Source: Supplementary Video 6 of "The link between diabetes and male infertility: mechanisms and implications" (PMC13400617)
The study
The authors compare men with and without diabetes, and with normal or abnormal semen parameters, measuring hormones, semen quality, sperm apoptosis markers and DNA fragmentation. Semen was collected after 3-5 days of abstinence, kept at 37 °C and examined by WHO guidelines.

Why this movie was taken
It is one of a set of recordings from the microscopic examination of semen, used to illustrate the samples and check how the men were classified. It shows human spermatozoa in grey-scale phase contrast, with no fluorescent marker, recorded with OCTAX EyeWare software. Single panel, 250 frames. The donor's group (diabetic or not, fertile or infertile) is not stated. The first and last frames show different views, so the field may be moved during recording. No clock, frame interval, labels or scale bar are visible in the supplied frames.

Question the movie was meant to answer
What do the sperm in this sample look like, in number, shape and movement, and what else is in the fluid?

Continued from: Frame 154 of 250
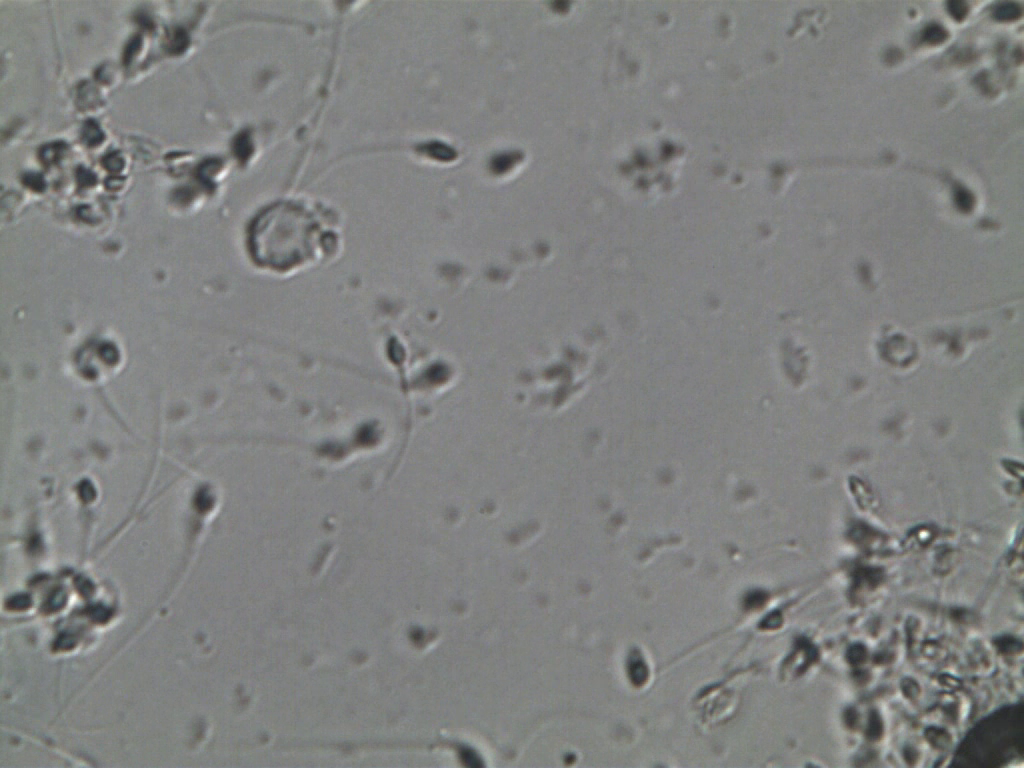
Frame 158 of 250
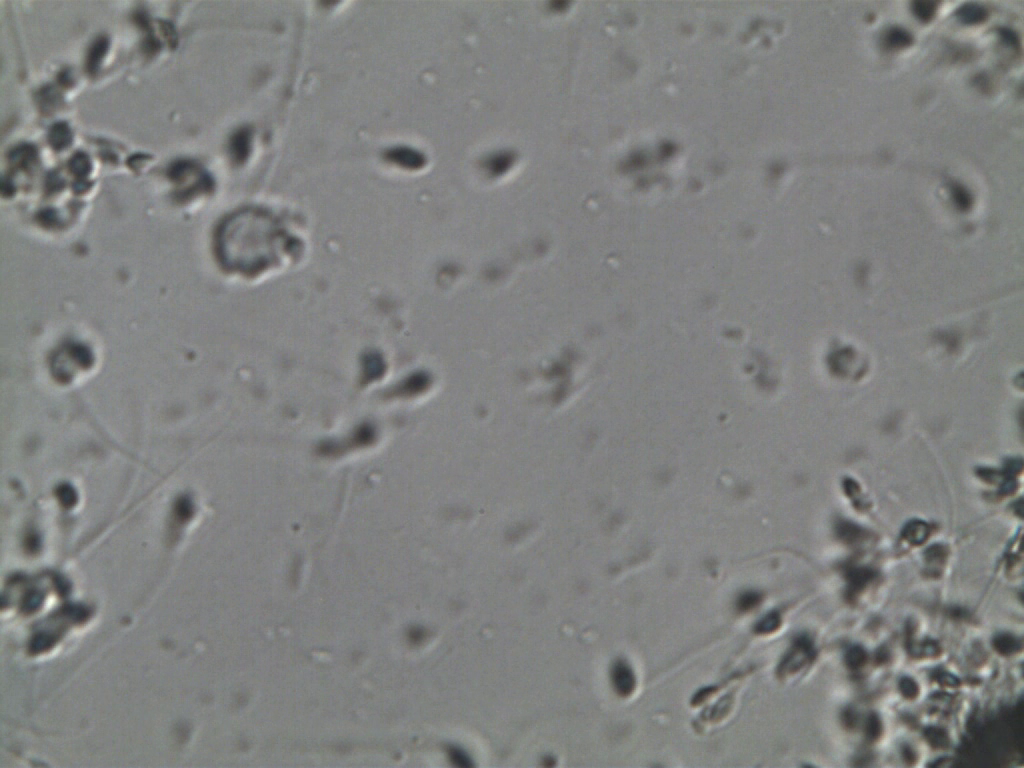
The sperm with the changing tail is still the only convincing sign of dynein-driven bending in this field, but the beat is not carrying it forward. Its flagellum bows out to the far side, straightens beneath the head and then slants back the other way, so the bend reverses again. Meanwhile, the head drifts along with a tailward component. Nonprogressive motility therefore fits better than swimming, though drag and tilt may contribute, and refocusing hides part of the tail.

Flow continues to test the contacts. The upper cluster, its fibrous strand and one small pointed head move together, supporting real adhesion, but a gap opens beside the next dark bodies and another nearby head stays put. I therefore overestimated how many heads the strand links. The large round cell keeps pace with the cluster and retains its small attached body, favouring a bleb or firm adhesion; the focus cannot settle which.

The sperm with a second swelling remains stationary, probably stuck to the glass, as the active sperm's tail passes across it.

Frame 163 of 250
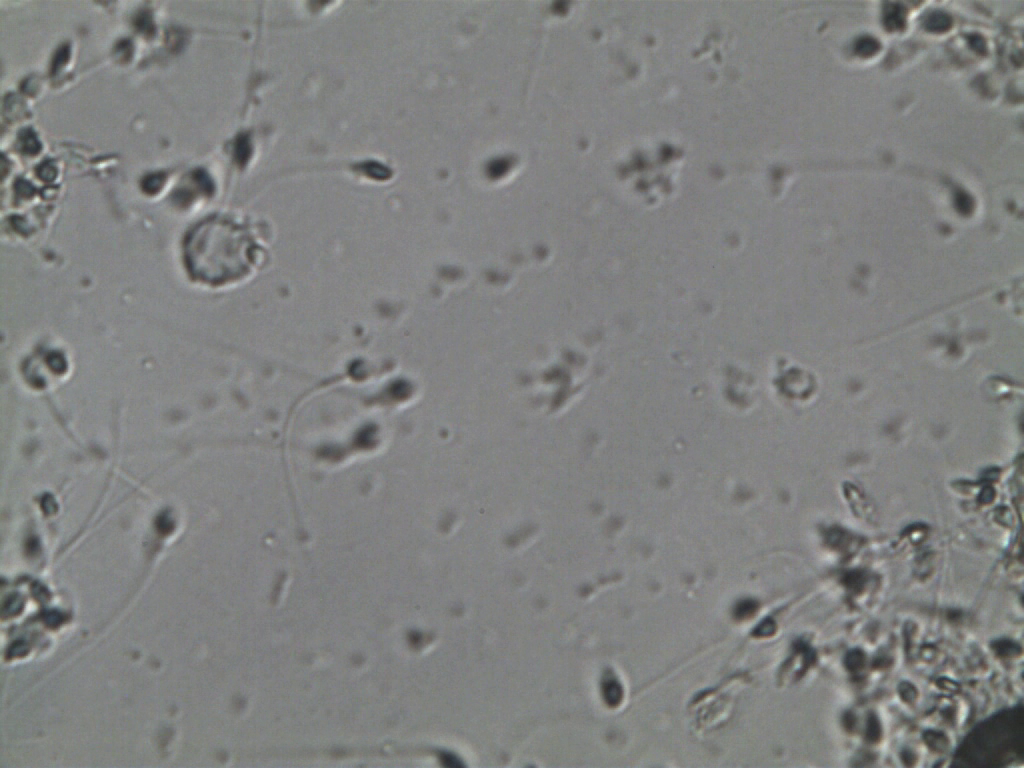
The sperm with the changing flagellum keeps bending, and most of its tail can now be traced. Beginning with a gentle curve below the head, it quickly deepens into a C-shaped arch that leaves the neck almost sideways and then turns back along the tail. This third change of shape supports dynein-driven bending, since neighbouring tails stay smooth. The beat still wins no visible progress: its head shifts about as far as the passive neighbour beside it, so the motility remains nonprogressive. Drag or rotation may exaggerate the arch.

Drift opens another false group above the large round cell: one head slides away while its partner stays almost in place. The round cell passes the same stationary head, still carrying its small body, which now looks like a clear-centred ring and favours a bleb over a sperm head. A flagellum reaching its upper rim keeps pace too, so a sperm may be adhering there, though overlap is possible. The sperm with a rounded envelope shows a dark head beside a paler lobe, consistent with retained cytoplasm or a coiled tail.

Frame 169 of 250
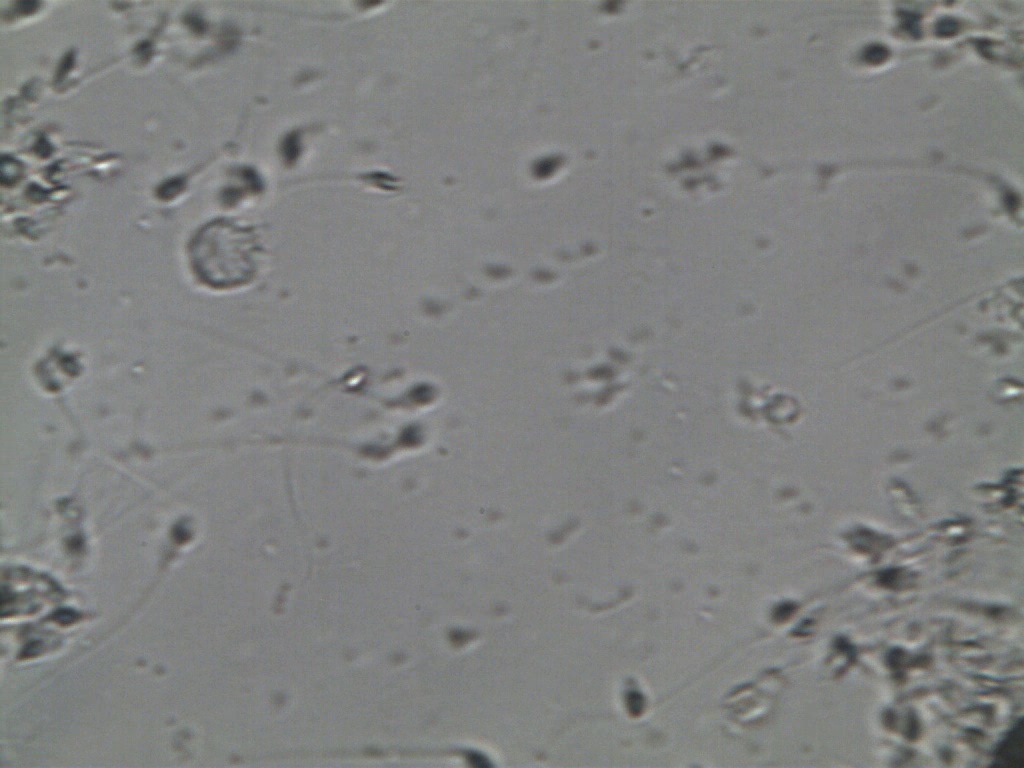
The sperm with the changing flagellum is still bending, without clear headway. Its neck stays sharply arched, but the far part of the tail briefly swings the other way, turning the C-shape into an S before the simple arch returns. A stiff tail drifting along would not readily do that while its neighbours keep their curves, so the axoneme is probably still active. The head, which bobs slightly across its path, drifts at nearly the same speed as the large round cell. The frame interval is unknown, so the beat rate cannot be judged.

Two motions now overlap. Late in the interval the slide moves, carrying cells on the glass together, while suspended cells keep drifting the other way. The round cell's nearly unchanged position is therefore a balance, not anchoring. No free sperm clearly makes headway.

Flow still makes and breaks contacts: the two heads above the round cell separate further, while a ring-like body at right overtakes and overlaps a granular one. The round cell's small attached body is no longer resolved because focus has softened, so its identity remains open.

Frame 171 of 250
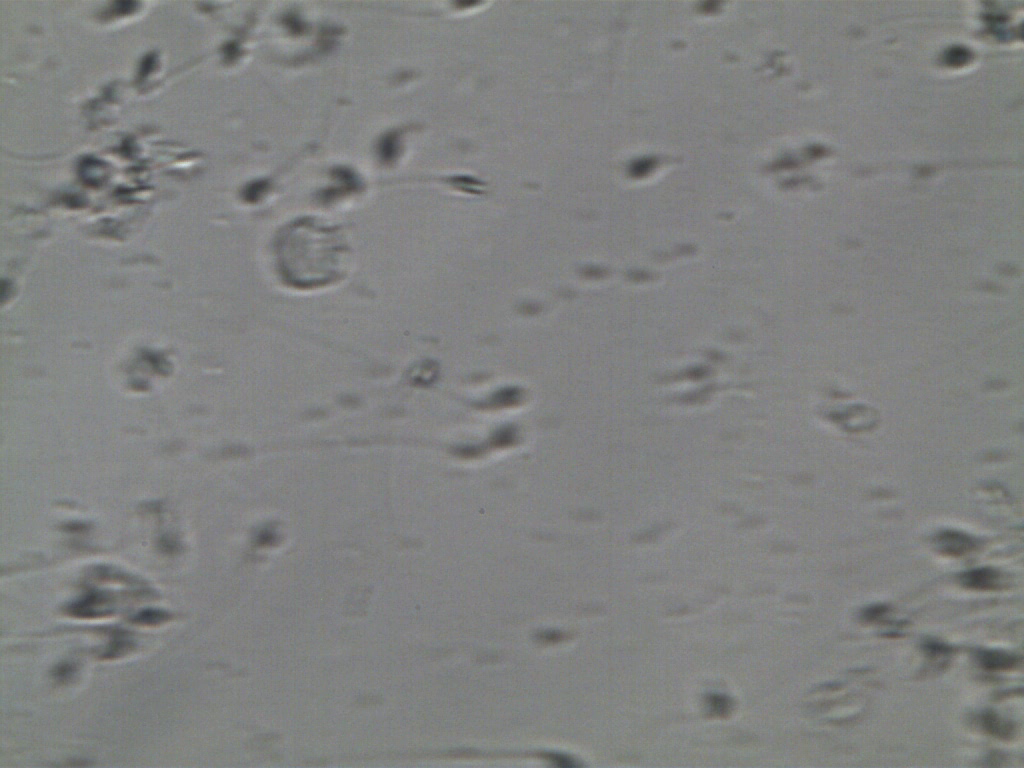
One sperm may now be moving under its own power while the slide carries everything else. A small bright-edged head, that of the cell with the changing tail, turns from a compact spot to a slender, tilted form and then to a rounded ring. A flat sperm head rolling between edge-on and face-on would look like this, and flagellar beating can drive such rolling.

The head also lags by about half a head length behind the suspended cells beside it, which keep together, so drift alone poorly explains its path. A faster layer of flow at its own depth could add to the lag, because its flagellum blurs out and a bend cannot be followed. Progressive swimming is still unproven.

The other sperm stay passive. The pair above the large round cell shifts slightly farther than it does, consistent with cells on the glass following the slide while suspended ones drift back.

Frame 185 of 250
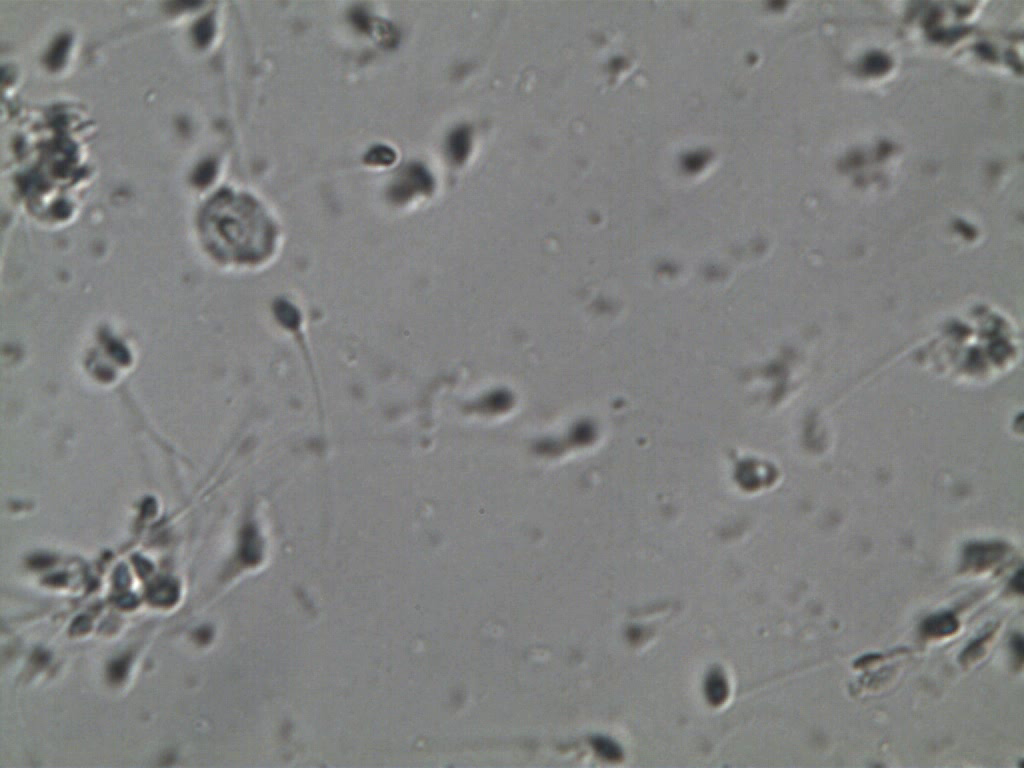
The sperm with the changing flagellum is beating and its head makes its largest excursion so far, closing toward the large round cell and gaining two to three head lengths on it. Its tail trails nearly straight, bends near the neck into an arch, straightens and then curves downward, a reversal best explained by dynein-driven bending. Much of the head's gain is swing rather than travel, however: the far tail keeps pace with a small rod-like particle drifting beside it, while the head crosses from one side of the tail to the other. Some forward thrust is possible, but clear progressive swimming is not shown.

Other movement remains passive. A slender head turns into an oval as it slips past two slower heads, but it goes tail first at roughly the drift speed, so flow probably rolls it. The two central sperm draw apart because the one with the second swelling stays with the glass as the slide moves, while the other drifts back, so they were never firmly joined.

Another sperm head drifts against the round cell's rim, but overlap could explain the contact. A ring-like structure lies within the round cell's outline, perhaps a nucleus, vacuole or overlying bleb, so its cell type stays open.

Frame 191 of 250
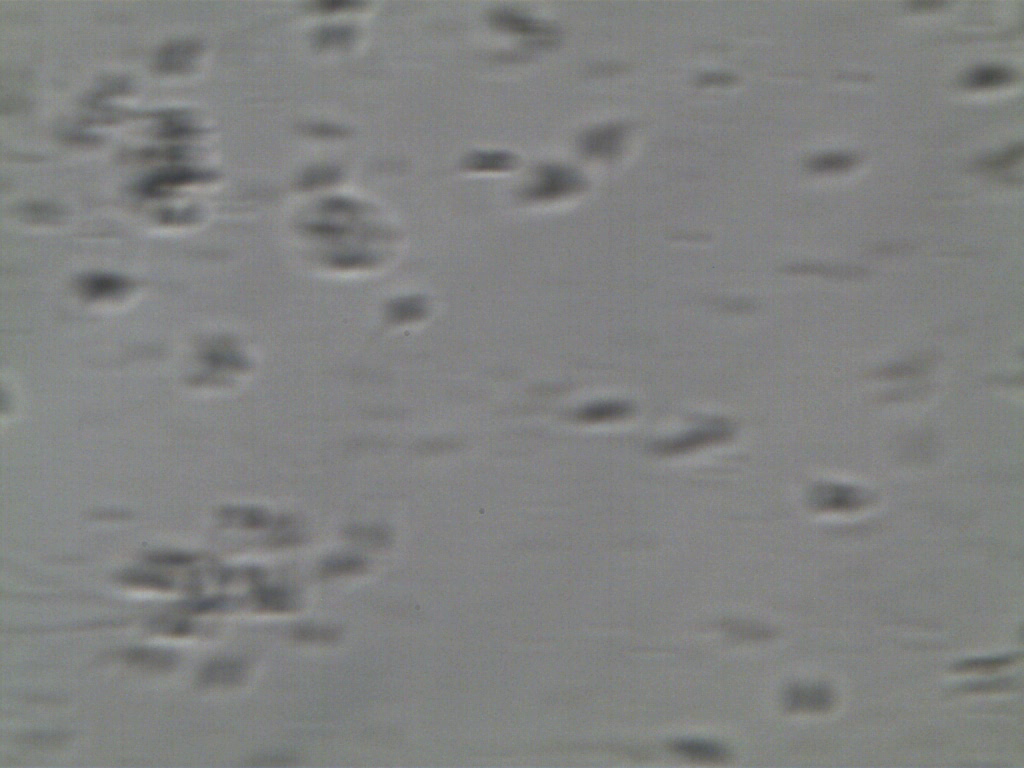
The sperm with the changing flagellum is still beating, but it makes no headway. Its tail curves gently, fades where it tips out of focus, lies nearly straight behind the head, then leaves the neck sideways in a sharp bend within about a frame. So local a bend, while neighbouring cells keep their shapes, points to dynein-driven sliding, although the slide was just starting to move and could have jolted it. The head swings sideways and falls about half a head length behind the large round cell, so beating mostly in place fits best. The head's sudden triangular outline probably comes from tilt plus overlap with a small particle beside it, not a shape defect.

The round cell and the sperm head at its rim stay almost together, mildly favouring adhesion, and the lower-left cluster largely keeps its arrangement. The final large shift carries nearly everything the same way, so the slide moved again; its blur hides the flagella and permits no motility verdict there.

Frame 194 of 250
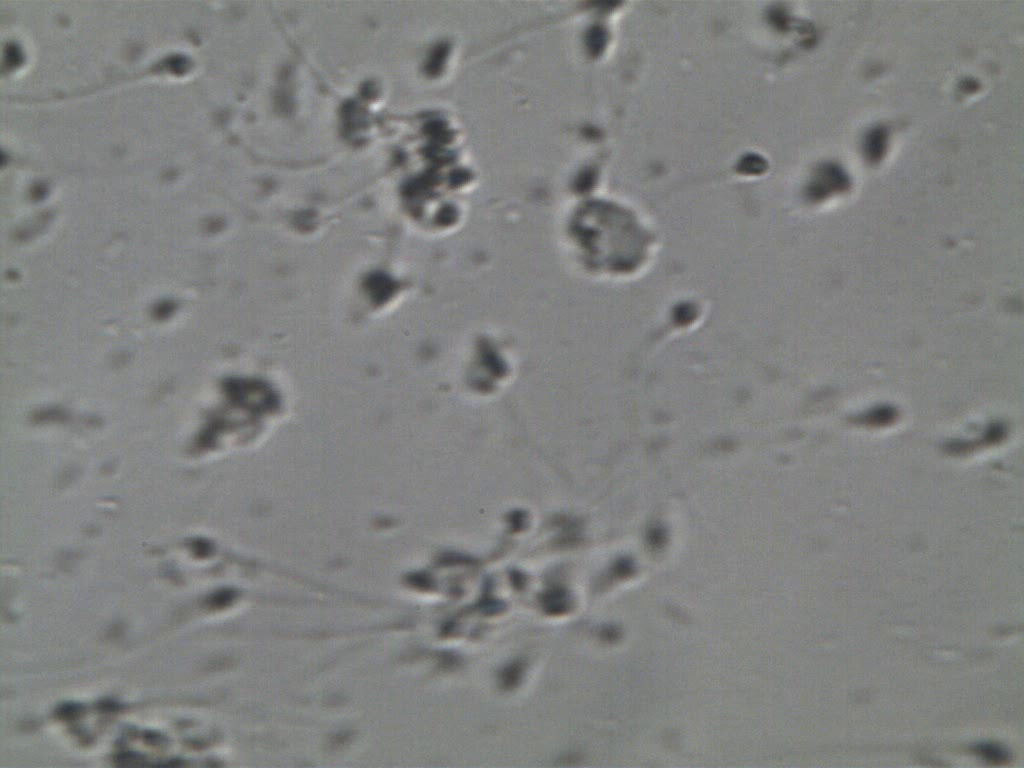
The sperm were carried by the slide again, and this move stops by the current frame. Nearly every head, clump and round cell shifts the same way by a similar distance, with residual differences well under one head length, so no cell shows independent swimming. The sperm with the changing flagellum has a rounded head, supporting tilt or overlap over a shape defect. Its tail now slants away from the neck in a gentle curve, but blur hid the change, so a beat cannot be confirmed.

Sharper focus clarifies the lower clump: newly arrived heads lie outside it, and at least one flagellum appears to run into its granular material. Tail entanglement is therefore probably part of the adhesion, alongside mucus or cell remnants. A compact granular aggregate with no obvious tails also enters, widening the evidence of debris.

The large round cell keeps its neighbouring sperm head and shows dark, off-centre lobes. A leukocyte nucleus is possible, but vacuoles or a degenerating germ cell could look similar; peroxidase or CD45 staining would help.

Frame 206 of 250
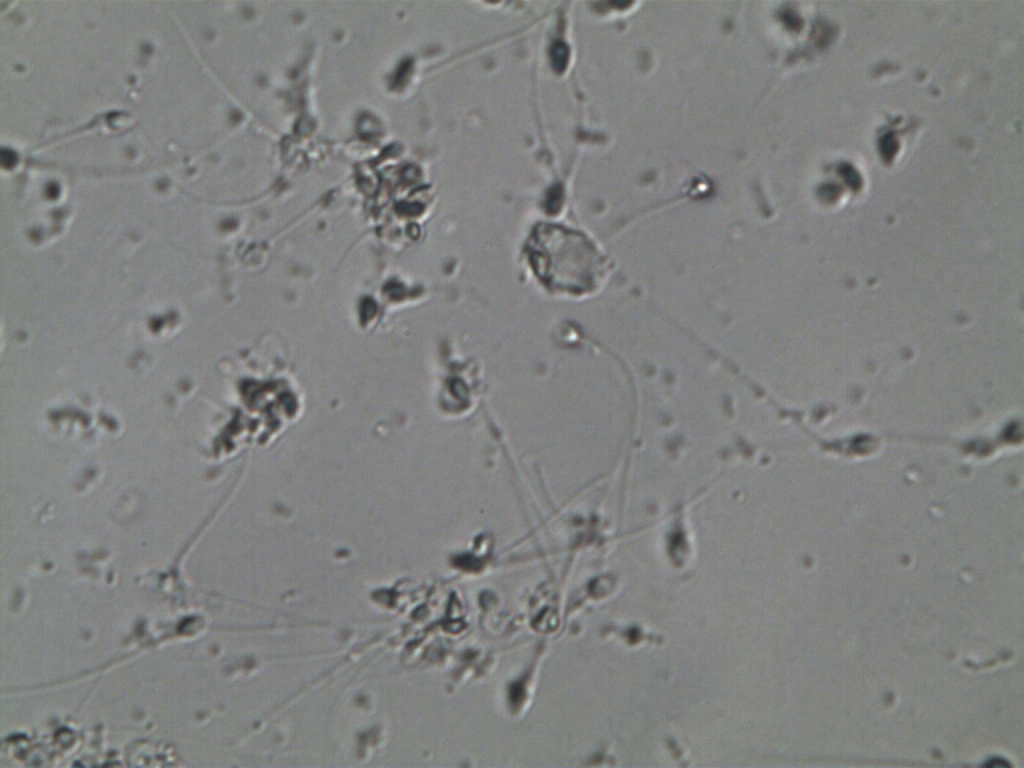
The sperm with the changing flagellum is bending strongly again, and this time its head sweeps under the large round cell, gaining roughly two head lengths on it. Its tail passes from an arch on one side through nearly straight to a broad arch on the other, which is a full reversal of curvature and best explained by dynein-driven bending. The middle of the tail hardly shifts while the head crosses over it, so most of the gain is the head swinging on its own tail rather than the cell swimming forward. The other flagella merely drift.

Refocusing exposes the architecture of the aggregates. A flagellum meets the compact granular mass that I had described as tailless, so sperm probably contribute to it. Several tails converge on the lower clump, strengthening the case for entanglement. The dark triangular body below the upper cluster resolves into two bodies that come apart, so its shape was overlap.

The sperm at the round cell's rim still keeps roughly level with it, its tail pointing away, which would suit head-first adhesion without showing engulfment.

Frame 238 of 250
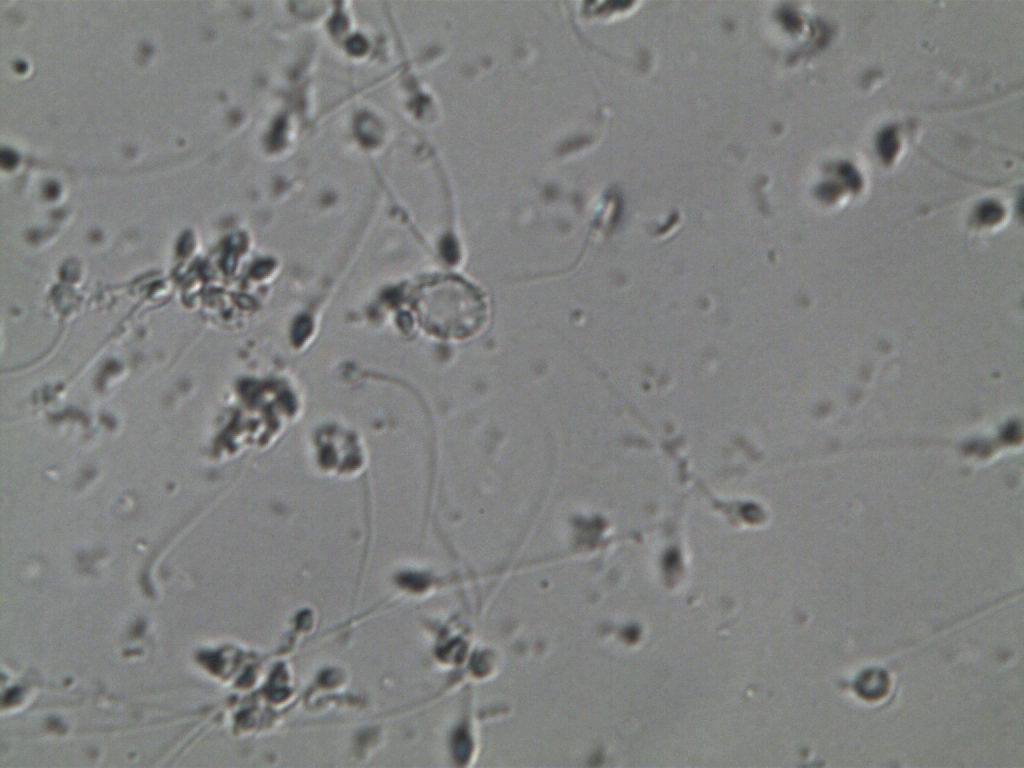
The sperm with the changing flagellum is beating, but it is not outrunning the flow. Early in the interval its head jumps from side to side by about half a head length between frames, which neighbouring drifting heads do not do. Its tail then goes from an arch to an S-shaped bend the other way, nearly straightens and arches again. Its head ends some three to four head lengths ahead of the large round cell, after a stall partway, yet the fibrous strand of the upper cluster drifts just as far and both clumps nearly as far. Faster fluid at its depth could therefore account for the gain, and progression stays unproven. A second sperm, right of the round cell, may be bending too: its straight tail becomes a hook while its head changes outline, though rolling in the flow could do this.

The upper cluster outruns the round cell and slides off the tail of a pointed-headed sperm, exposing that contact as overlap. Yet its oval heads stay together around a shared core, strengthening the case for real agglutination.

The ring within the round cell's outline now sits at its edge, so it was not a nucleus; an attached bleb or sperm head is likelier. Drift brings the cell against a nearly still dark body, while the sperm at its upper rim keeps pace, again favouring adhesion.

